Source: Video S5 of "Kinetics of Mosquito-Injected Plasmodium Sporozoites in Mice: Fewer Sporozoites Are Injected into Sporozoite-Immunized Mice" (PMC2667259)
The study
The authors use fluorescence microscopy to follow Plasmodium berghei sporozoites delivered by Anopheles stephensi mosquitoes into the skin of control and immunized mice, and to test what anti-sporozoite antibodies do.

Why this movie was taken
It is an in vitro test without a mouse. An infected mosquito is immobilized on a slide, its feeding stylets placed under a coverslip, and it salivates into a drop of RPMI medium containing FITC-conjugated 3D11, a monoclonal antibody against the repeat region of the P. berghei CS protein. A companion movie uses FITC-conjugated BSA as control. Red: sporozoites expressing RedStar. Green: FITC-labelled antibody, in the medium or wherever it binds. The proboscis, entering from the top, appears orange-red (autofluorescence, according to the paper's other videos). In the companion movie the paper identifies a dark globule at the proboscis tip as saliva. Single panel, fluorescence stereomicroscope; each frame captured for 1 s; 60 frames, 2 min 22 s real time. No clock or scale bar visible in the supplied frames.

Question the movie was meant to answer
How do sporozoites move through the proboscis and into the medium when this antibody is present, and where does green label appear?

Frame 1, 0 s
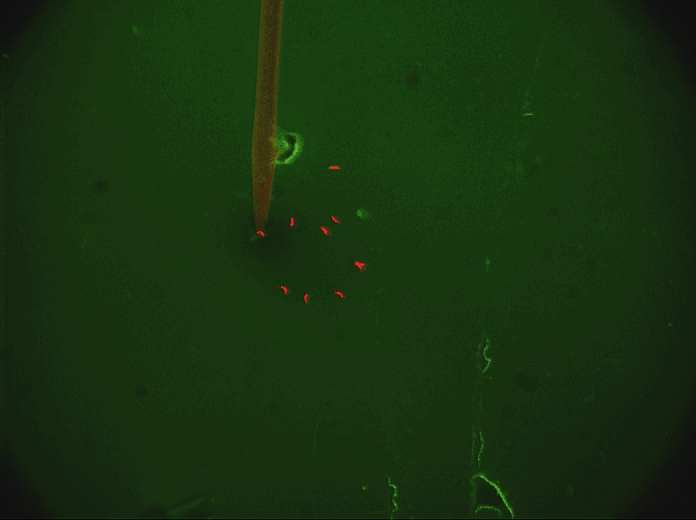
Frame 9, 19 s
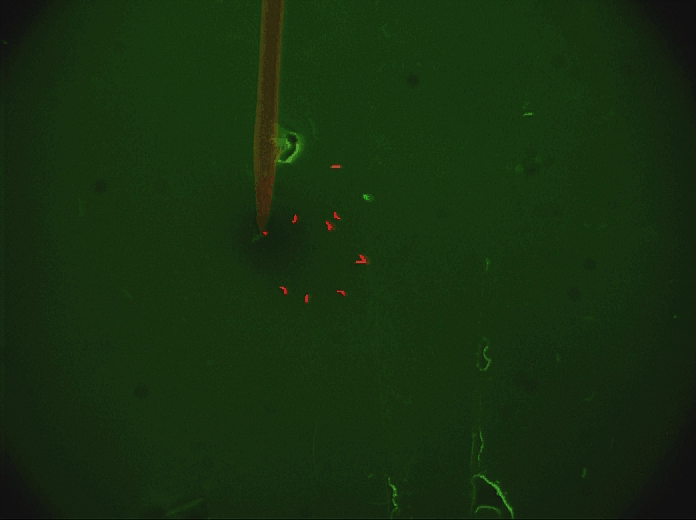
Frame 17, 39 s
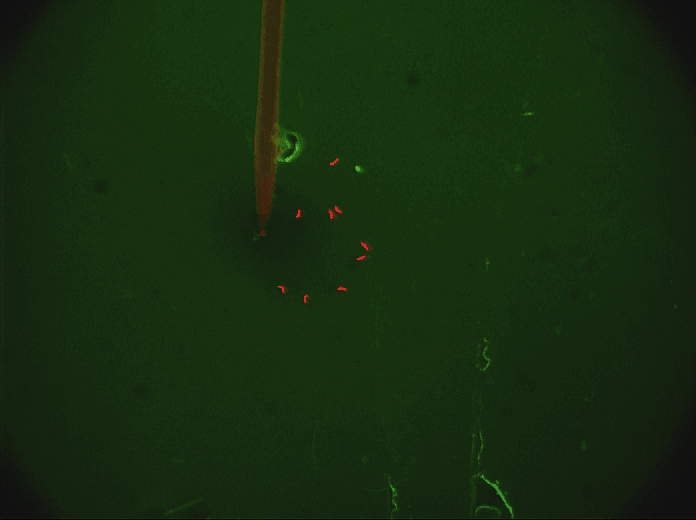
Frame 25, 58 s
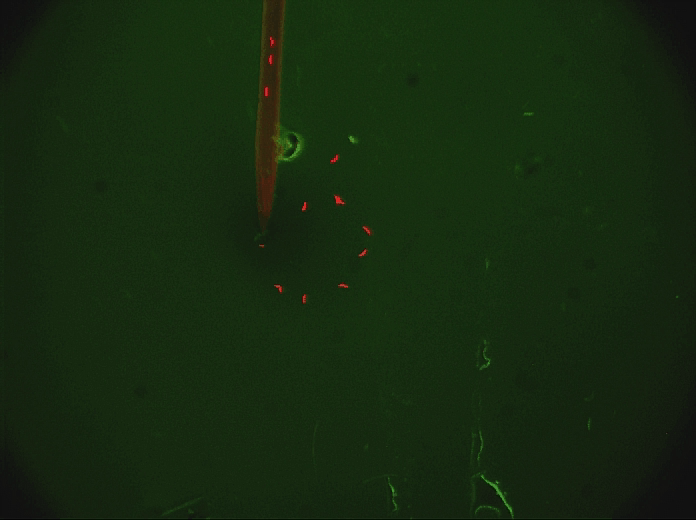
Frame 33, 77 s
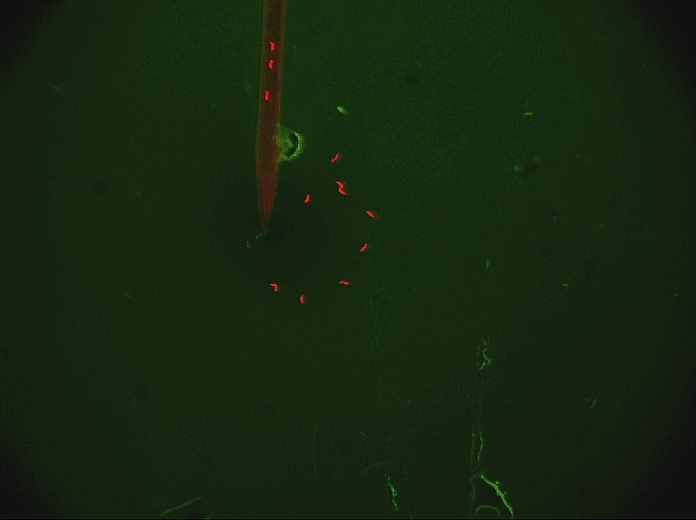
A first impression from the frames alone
One sporozoite loses most of its RedStar at the outlet and afterwards carries 3D11 label. Seen: RedStar at the tip falls strongly between about 7 and 36 s while the free neighbours stay bright. The object slips through the FITC patch at about 46-55 s and then drifts as a dim, FITC-bearing body, lying full length at 113-116 s and still dim. Bleaching should have dimmed every parasite. Established: anti-CS antibodies can injure sporozoites, and loss of cytoplasmic fluorescence is used as a death readout. Inference: membrane damage at the outlet, before the parasite is free in the medium. Mechanical injury in the stylets would look the same.

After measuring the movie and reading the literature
One parasite seems to fade at the mouthparts
One malaria parasite held at the mosquito's mouthpart tip seems to lose about 85% of its red glow within a minute and drift off as a faint body, but it may have been hidden and replaced by another, and a fading body also occurs in the antibody-free control, so the movie does not show that antibody damaged it.

What is missing comes first. No dye, isotype antibody or raw channel tells death from disappearance here, and the two tests I could run weaken the claim. In the BSA control, without antibody, one small body away from the tip fades from 2439 to 560-950 over about 75 s and stays as a faint elongated form while a neighbour stays near 5000. And a bright parasite can be hidden in the distal proboscis of S5.

What is seen: at the start a sporozoite lies at the stylet tip, as red as its neighbours. Between about 10 and 45 s the red at the tip falls smoothly from about 5000 to 1200-1600, then 900 at the green patch. A dim object is present at or just beyond the tip in every frame from 17 to 24. It drifts away as a body with about 12% of the starting red and never recovers. At 113-118 s it is thin, sharp and nearly full length. Luma falls with red, so this is not only a colour error. Isolated neighbours mostly end at 0.81-1.14 of their start, though their display is clipped.

What is not settled: whether it is one parasite. The red footprint shrinks before its peak falls, as if it were withdrawn, and at 94-96 s a full-bright parasite appears at the outlet although none was visible below the three stalled ones. That could be the original. This parasite then rests at the outlet for 45 s, losing only about 25%. So 1 of 2 outlet parasites fades.

The antibody label is probable, not secure. The codec stores colour in 2x2 blocks, and a red neighbour flashes green for about four frames. A third of the faint body's pixels are neutral, a third green and a third red. In favour, the equally dim BSA body shows no green excess.

My inference is a damaged parasite leaking red protein (about 50%), more likely mechanical or prior damage than 3D11. S6 could not be scored.

The paper reports green, antibody-coated sporozoites, the plug, stasis and lower counts; Fig. 7B is a single still. Killing by 3D11, and loss of cytoplasmic fluorescence as its readout, are known. Only place and speed would be new. A fair test is a membrane dye with 3D11, isotype IgG and BSA, scoring many outlet passages at high magnification.

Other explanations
1. Identity swap, about 35%: the bright parasite withdrew into the tip and a second, already dim body left. For: footprint shrinks while the peak stays high; a full-bright parasite later appears at the outlet without visible transit. Against: no frame shows a bright and a dim object side by side at the tip before frame 25; fading is smooth.
2. Focus, tilt or shadow alone, under 10%. For: in S4 a parasite crossing a dark splinter falls to 112-250 and recovers to 4587. Against: the S5 body never recovers and is sharp and lengthwise at frames 48-50.
3. Bleaching, about 3%. Against: isolated neighbours mostly end at 0.81-1.14 of their start, with the clipping caveat.
4. Compression colour error as sole cause of dimming, about 2%: luma falls as well. It could account for much of the apparent antibody label. For real label: the faded S4 body has green/red near -0.1 for most frames, against roughly 0.7 for the S5 body late on.
5. Antibody injury at the outlet, the first reader's reading, about 15% (inside the best explanation).

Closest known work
Nearest opened: PMC11828480 (passages): the same antibody, 3D11, kills P. berghei sporozoites in vitro in a dose-dependent way, scored by loss of GFP+ events at 2 h; it cites Aliprandini 2018 for killing that depends on motility and cell wounding. Same antibody and species; differs in dissected parasites, time scale and no proboscis.
PMC10468621 (passages): loss of cytoplasmic GFP plus propidium iodide uptake as killing readout for anti-CSP antibodies, 45 min in suspension. Same readout; human PfCSP antibodies.
PMC6247089 (passages): 3D11 reduces sporozoite motility in skin within 5-30 min; no outlet event in the passages read.
PMC6737240 (whole letter): stresses trapping in immune complexes.
Aliprandini 2018 was searched for, not found in the open set, not read.
Left as new: only the place (stylet outlet) and the speed (tens of seconds), in one ambiguous parasite.

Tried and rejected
- Red-threshold tracking alone merges the tip object with the autofluorescent proboscis; replaced by aperture and red-minus-green sums.
- A check returned no output and is not used.
- The second outlet parasite's apparent halving in thresholded sums (4275 to about 2100) was rejected: aperture sums give 5594 to about 4000.
- The S4 parasite by the splinter is shadowing, since it recovers.
- An S4 track falling to 0.16 sits at the right edge of the field and was not counted.
- Frame 36 is a blended frame with doubled objects and was excluded.
- My first draft gave identity swap 25% on the ground of unbroken tracking; checks raised it to 35%.

